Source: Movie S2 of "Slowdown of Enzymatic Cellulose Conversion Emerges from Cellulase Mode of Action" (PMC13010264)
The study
The authors use time-lapse atomic force microscopy (AFM) in liquid to follow single bacterial cellulose fibres (from Komagataeibacter xylinus), lying on graphite, during exposure to either dispersed cellulases of the fungus Trichoderma reesei or the cellulosome of Clostridium thermocellum. No cells are present.

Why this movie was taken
It belongs to the cellulase series and follows one "elementary unit", a crystalline nanodomain of a fibre. By file order it is the high-loading run (20 µL of 200 µg/mL cellulases, room temperature, about 0.5 frames per min, 4 nm per pixel). The frame size and rate also resemble Movie S3 (100 µg/mL, 35 °C), so the dose and temperature are not certain. Single panel; colour is surface height, not fluorescence: dark blue is low, then grey-blue and orange, white is high, over 18 nm. Scale bar 100 nm. The printed clock runs from 00:00:00 to 00:41:44, read as h:min:s, about 18 frames. Whether the first frame precedes enzyme addition is not stated.

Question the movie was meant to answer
Does the height and shape of the cellulose unit change in the presence of cellulases, and if so where and when?

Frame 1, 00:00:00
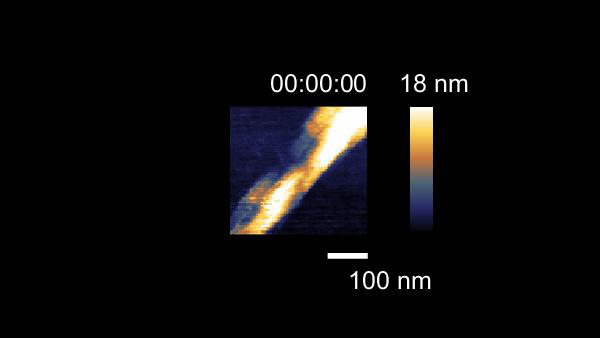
The fibre is a bundle of cellulose microfibrils spun by *Komagataeibacter*, in which parallel β-1,4-glucan chains pack into crystals through hydrogen bonding and stacking. Dense crystalline stretches are thought to alternate with less ordered ones, and the "elementary unit" followed here is one such crystalline nanodomain. From other work, *T. reesei* attacks this substrate with a mixture: endoglucanases cut accessible chains internally, while the cellobiohydrolases Cel7A and Cel6A thread chain ends, from the reducing and non-reducing end respectively, and release cellobiose as they advance. The experiment asks whether this chain-by-chain removal lowers or reshapes the unit, and whether it begins at its ends, sides or top.

At the start the fibre is continuous but uneven. Two tall segments, one markedly broader, reach or exceed the 18 nm ceiling, and a lower neck of roughly 10–15 nm joins them. Because the tall crests saturate the scale, early thinning there could go unseen. Thinner material, about 6–11 nm, lies against one flank, probably loose microfibrils or side bundles. The neck and these strands may be more accessible to enzyme, but this is a guess. Individual enzymes cannot be identified, and with enzyme timing unknown, this frame is a reference rather than a proven untreated state.

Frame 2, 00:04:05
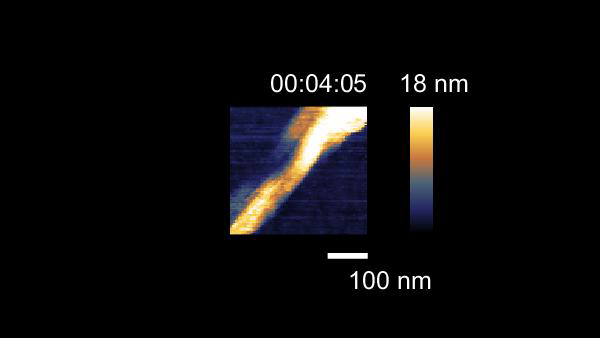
The narrower crystalline segment has lost height over these four minutes. Its crest, at or above the 18 nm ceiling before, now reads mostly about 15-17.5 nm, while the segment keeps its length and much of its width. The neck stays continuous at roughly 12-14 nm, only 1-2 nm lower than before, so the fibre has not been cut there. The loose material beside the thinned segment also appears lower, from about 9-10 to 6 nm, though part of it has left the field as the whole fibre shifted sideways, probably by drift.

Thinning along the crest, without a break, fits removal of chains or whole microfibrils from the exposed surface. Earlier AFM of *T. reesei* cellulases on such fibres showed this kind of lengthwise thinning by stripping of surface fibrils (PMC8576811). Here it is an inference: settling or rolling of the bundle could also lower the crest. The graphite has not darkened, which argues against a simple height offset. The crest of the broader segment remains saturated, so similar loss there would be hidden.

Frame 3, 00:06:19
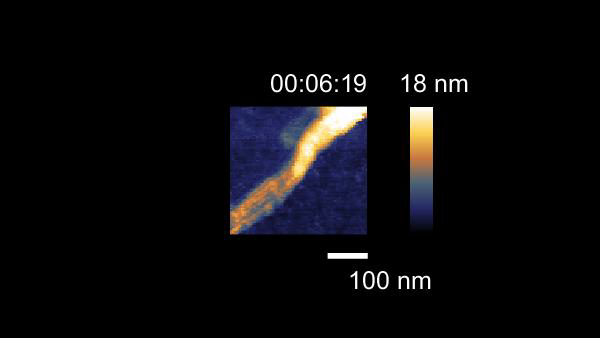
The fibre is now losing cellulose along its visible length, from its flanks as well as its top. In just over two minutes the narrower segment drops from about 15-17 nm to 10-12 nm and loses roughly half its cross-section. A shallow groove, floored at about 8 nm, opens along its axis between two ridges, probably sub-bundles of microfibrils exposed as covering material goes. The neck also falls, to about 9-11 nm, but stays connected.

The broader segment changes as much in bulk: its cross-section falls by at least a third, even with saturation hiding part of the earlier height. Its sloping flank is gone, the side bundle sinks from about 10 to 7 nm, and the crest nearest the neck leaves the saturated range at roughly 14-17 nm.

Loss near 2 nm per minute is about ten times the median local rate of 0.19 nm per minute seen earlier with dispersed cellulases (PMC8576811). Many cellobiohydrolases working in parallel could contribute, but whole microfibrils peeling away would fit better. Harder tip pressure or bundle rearrangement is also possible. The graphite reads slightly higher, so a downward baseline shift is not the explanation.

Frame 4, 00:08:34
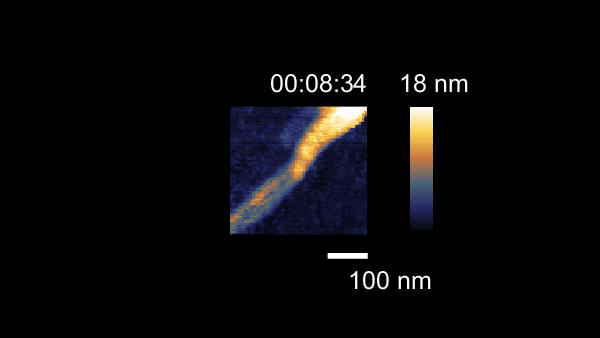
Loss slows sharply in this interval. The whole fibre reads lower, but the graphite also drops by about 1 nm, which accounts for much of the change. Allowing for that, the taller and the narrower segments each lose only about a tenth of their cross-section, against a third to a half in the interval before. The step down to the neck stays in place, so the taller segment is not being shortened from that end. Slow stripping of chains along the surface would fit, though single enzymes are not resolved. The rapid phase may have removed the loosest microfibrils and left better-packed ones, which is a guess.

The narrower segment has mostly sunk to readings of 7-9 nm and keeps most of its width. Of its two ridges, one persists as a thinner strip at 9-11 nm while the other has flattened, perhaps because the surviving sub-bundle is better packed or less accessible. The neck reads about 8 nm but remains connected, and its true drop is less than 1 nm. The side bundle fades to 4-5 nm.

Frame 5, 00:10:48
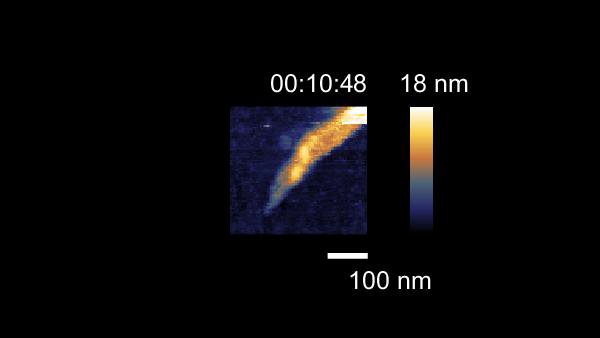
The fibre has been severed: the narrower segment now ends in a tapered stub about 100 nm beyond the taller segment, with bare graphite where cellulose 7-11 nm high had reached the edge of the field. Losing its full height in about two minutes, after thinning had slowed, suggests that a weakened piece broke and detached or was swept away by the tip. In earlier work dispersed cellulases thinned such fibres with minimal fragmentation (PMC8576811), which also points to a mechanical step here. Rapid digestion could contribute, and cellobiohydrolases working from the new chain ends could sharpen the stub, but its taper could equally be a fracture shape. The persistent ridge vanished too, so my guess that it was less accessible looks weak.

The taller segment shows no net loss over the same two minutes. It keeps its end, with two knobs at about 14-16 nm. Farther along it reads about 1 nm lower but is about a tenth broader, so its cross-section is unchanged: the bundle has probably spread flatter or rolled. At the far end, saturated height stops abruptly along one scan line, suggesting material shifted or the tip jumped mid-scan, not gradual hydrolysis.

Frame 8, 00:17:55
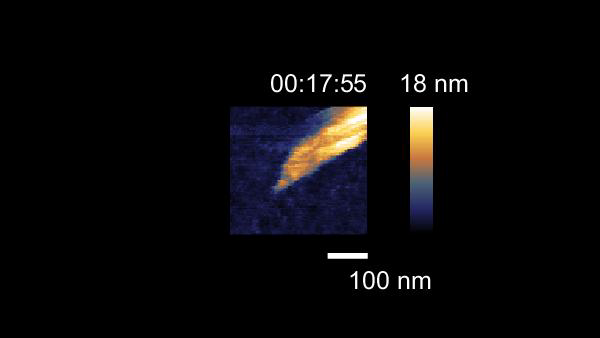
The broken end keeps receding, and the end of the surviving crystalline segment narrows. The low stub, about 100 nm long after the break, is mostly gone by 00:13:11 and nearly absent two minutes later. The taller segment's end then holds its place but tapers to a point: its outermost 50 nm loses roughly a third to half of its cross-section, and its knobs fall from about 14-16 to 9-13 nm, mainly between 00:13:11 and 00:15:33. The body behind it loses far less, about a tenth. Chain removal from the exposed end by cellobiohydrolases would fit this end-weighted loss, but another piece could also have detached.

Farther along, the fibre appears broader and taller at 00:13:11, with cellulose above 18 nm on one flank, then returns close to its former cross-section by 00:15:33. Because cellulose cannot regrow, bundle movement or a change at the tip is likelier than real gain followed by loss. This tall region then resolves into two lengthwise ridges around 15-18 nm or more with a groove between, probably sub-bundles being exposed by chain loss, or splaying apart. The graphite stays nearly level.

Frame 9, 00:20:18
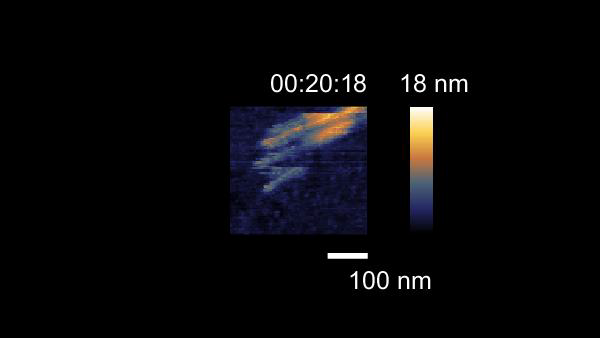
The free end of the surviving crystalline unit has become mobile, and seems to have been caught in several positions within one scan. Its end, recently about 9-13 nm high, now appears as three pieces mostly 7-9 nm high, one carrying a narrow ridge near 10-11 nm and some lying over previously bare graphite. The pieces end in similar points about 60 nm apart, and one is cut off along a single scan line. One end swinging, or being pushed by the tip, explains this better than three new strands.

Endoglucanases and cellobiohydrolases could have weakened contacts with the graphite and between sub-bundles. In earlier work with the cellulosome, a different enzyme system, attacked fibrils became movable by the tip, which was not seen without active enzyme (PMC8576811).

Farther along, the unit is still a bundle. Its paired ridges survive but fall from roughly 15-18 nm or more to 10-14 nm, with a deeper groove between them, and the graphite changes too little to explain this. Chain loss and splaying or settling of the shifting bundle would both fit, so the lost height is not all digested cellulose.

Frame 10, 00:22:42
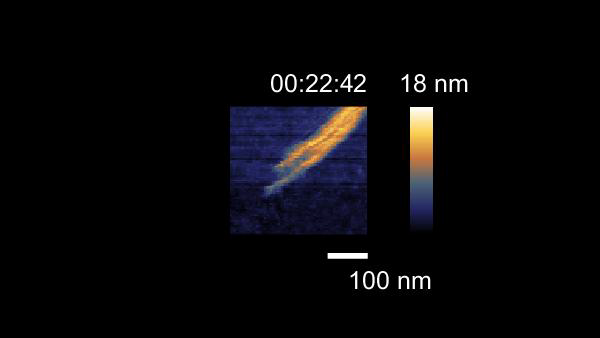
The surviving crystalline segment is a coherent bundle: two sub-bundles lie side by side, joined along most of the visible length and parted near the free end. The lowest of the pieces seen at 00:20:18 matches the present tip's location, which supports reading those pieces as one mobile end.

The ridges now read about 12-14 nm, up from 10-14 nm. Cellulose cannot regrow here, and the graphite beside the fibre also reads up to about 1 nm higher, so baseline offset plus a bundle that moved or resettled explains the rise. Against 00:17:55, before the end moved, the body has still lost roughly a quarter of its cross-section, so part of the height that vanished during the movement did not come back. Digestion or a shed sub-bundle could explain that.

The lengthwise groove has persisted through this rearrangement, supporting real sub-bundles. Near the end it deepens to roughly 7-9 nm, and one sub-bundle extends some 50 nm past the other as a thin strand about 6-8 nm high. Cellobiohydrolases entering from chain ends could produce this frayed, uneven end, but mechanical splitting of a loosened tip would look similar.

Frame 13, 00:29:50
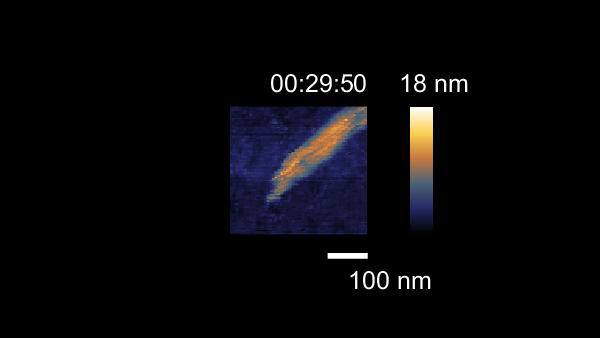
The surviving crystalline unit loses some height early in this interval, then largely holds its size while its sub-bundles draw back together. By 00:25:05 its main ridges fall from about 13-15 to 11-13 nm, but the graphite also reads roughly 1 nm lower, so true chain loss is probably small. They then stay near that height.

Near the free end, the sub-bundles close up and their groove becomes shallower. The protruding strand merges into a broader tip, and local height recovers to about 11-13 nm. Because cellulose cannot regrow, that groove was at least partly a gap between movable sub-bundles, not only a trench cut by enzymes. The tip barely recedes.

Hydrolysis therefore appears slower than before the break, perhaps because the remaining chains are tightly packed or cellobiohydrolases are stalled; neither is visible. At the opposite side, the tall ridge drops into lower, forked strands of about 8-11 nm. Drift helped reveal them, so new splitting is uncertain.

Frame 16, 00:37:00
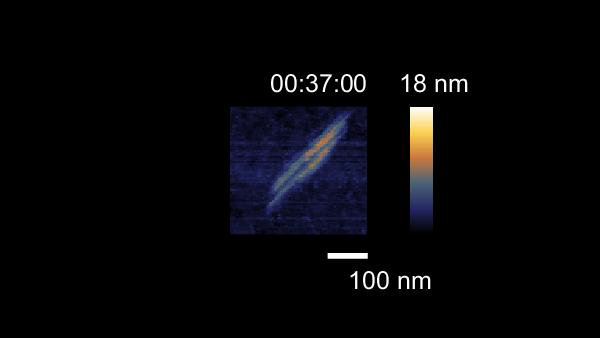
The crystalline unit comes free at both ends and loses a large share of its cellulose in one step. It is intact at 00:32:14, with its body at about 13-15 nm, up from 11-13 nm, probably because the bundle rolled or gathered. By 00:34:37 its connection to the rest of the fibre is gone, leaving an island roughly 320 nm long whose crests reach only about 10-12 nm. Its body is also about a fifth narrower, so its cross-section has fallen by about 40%, with no drop in the graphite to explain it. The break lies near the low forked strands, which may have been a weak, less ordered link between nanodomains. So large a loss in one frame, from the sides as well as the top, suggests that cellulose detached as well as being digested, perhaps with tip force contributing.

By 00:37:00 change is much smaller. One of two prongs at the newer end disappears and that end thins, while the sub-bundle near the older end sinks from about 9-10 to 7-8 nm, partly because the graphite reads about 0.5 nm lower. The middle and the total length hardly change. Cellobiohydrolases entering from both ends would fit this tapering. The lengthwise groove persists.

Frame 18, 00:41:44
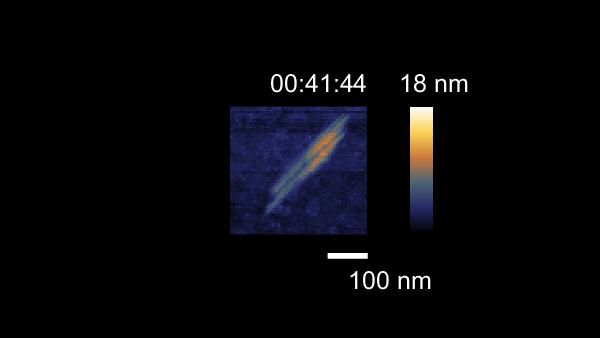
The isolated crystalline unit barely changes over these last five minutes, so the loss around 00:34:37 looks like a short episode tied mostly to detachment. Its length stays near 315 nm and its total volume changes by only a few percent. Its middle stays at about 10 nm, or 8 nm above the graphite, and its older end at about 7-8 nm. The graphite reads slightly higher, which may hide a loss of up to about 1 nm at the older end, near the limit of what can be measured. At the newer end one sub-bundle stops short of the other, as it already did, and the tip does not measurably recede, so there is no clear sign here of cellobiohydrolases shortening the unit from its ends.

The groove blurs at 00:39:23 and returns, so the two sub-bundles have not fused; shifting strands or a temporarily blunter tip would explain it.

Overall, the unit fell from above 18 nm to about 10 nm in bursts, with breaks and rearrangements between quiet periods. The residue is probably well packed or poorly accessible, though stalled or inactivated enzymes would look the same.

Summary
*T. reesei* cellulases are known to combine endoglucanases, which cut accessible chains, with cellobiohydrolases, which thread chain ends and release cellobiose. Here only the cellulose is resolved, so their action is inferred. At 00:00:00 the fibre had two segments at or above the 18 nm ceiling, joined by a lower neck. Loss was fastest between 00:04:05 and 00:06:19, when the narrower segment lost about half its cross-section and the taller one at least a third, flanks included. The narrower segment, down to 7-9 nm by 00:08:34, then broke away by 00:10:48, and its remaining stub was nearly gone by 00:15:33. The taller segment's end tapered, and its body resolved into two lengthwise sub-bundles by 00:17:55. Its free end then swung about, leaving the body roughly a quarter smaller by 00:22:42, and changed slowly until 00:32:14. By 00:34:37 the unit had also separated from the rest of the fibre, and its cross-section dropped by about 40%. The remaining island, about 320 nm long, hardly changed through 00:41:44. Loss therefore came in bursts, with digestion, detachment and bundle movement probably all contributing.

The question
Yes, height and shape both change, but the movie answers only partly. Thinning is clearest from 00:00:00 to 00:06:19, along the top and flanks of both segments; much of the further drop to 00:08:34 is baseline. Breaks appear at 00:10:48 and 00:34:37. The surviving unit falls from above 18 nm to about 10 nm in its middle and 7-8 nm toward its older end, and becomes a grooved, tapered island. The overall drop far exceeds the baseline shifts of about 1 nm. The thinning matches earlier work, in which dispersed cellulases strip surface fibrils, but that work saw minimal fragmentation and slower loss, about 0.19 nm per minute (PMC8576811). The roughly 4 nm sampling fits the high-loading, room-temperature run, which could help explain the speed. Whether cellulases caused each step is not shown: there is no enzyme-free control here, enzyme timing is uncertain, tip force could move cellulose, and saturation hides early loss.

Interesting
1. In the final frame the two sub-bundles overhang at opposite ends, by roughly 45 nm each, and have similar lengths. They may have slid past each other, broken unevenly, or have opposite chain polarity and be eroded from opposite ends. Earlier work found fibrils of one fibre degraded in opposite directions even without Cel6A, implying mixed polarity (PMC8576811). The stagger is fairly certain, its cause is not. Test with Cel7A plus an endoglucanase, reducing-end labelling, and an enzyme-free scan.

2. Neighbouring segments of one fibre met different fates: one vanished within about 15 minutes while the other persisted. Packing or local enzyme density may differ. The contrast is clear, the reason a guess. Test by mapping crystallinity or stiffness first, then imaging labelled cellulases.

3. The final island stayed nearly constant for about seven minutes, suggesting a resistant core or stalled enzymes. Confidence is moderate, as the window is short and the baseline drifts. Test by adding fresh cellulases or β-glucosidase, which removes inhibitory cellobiose, and watching whether thinning resumes.

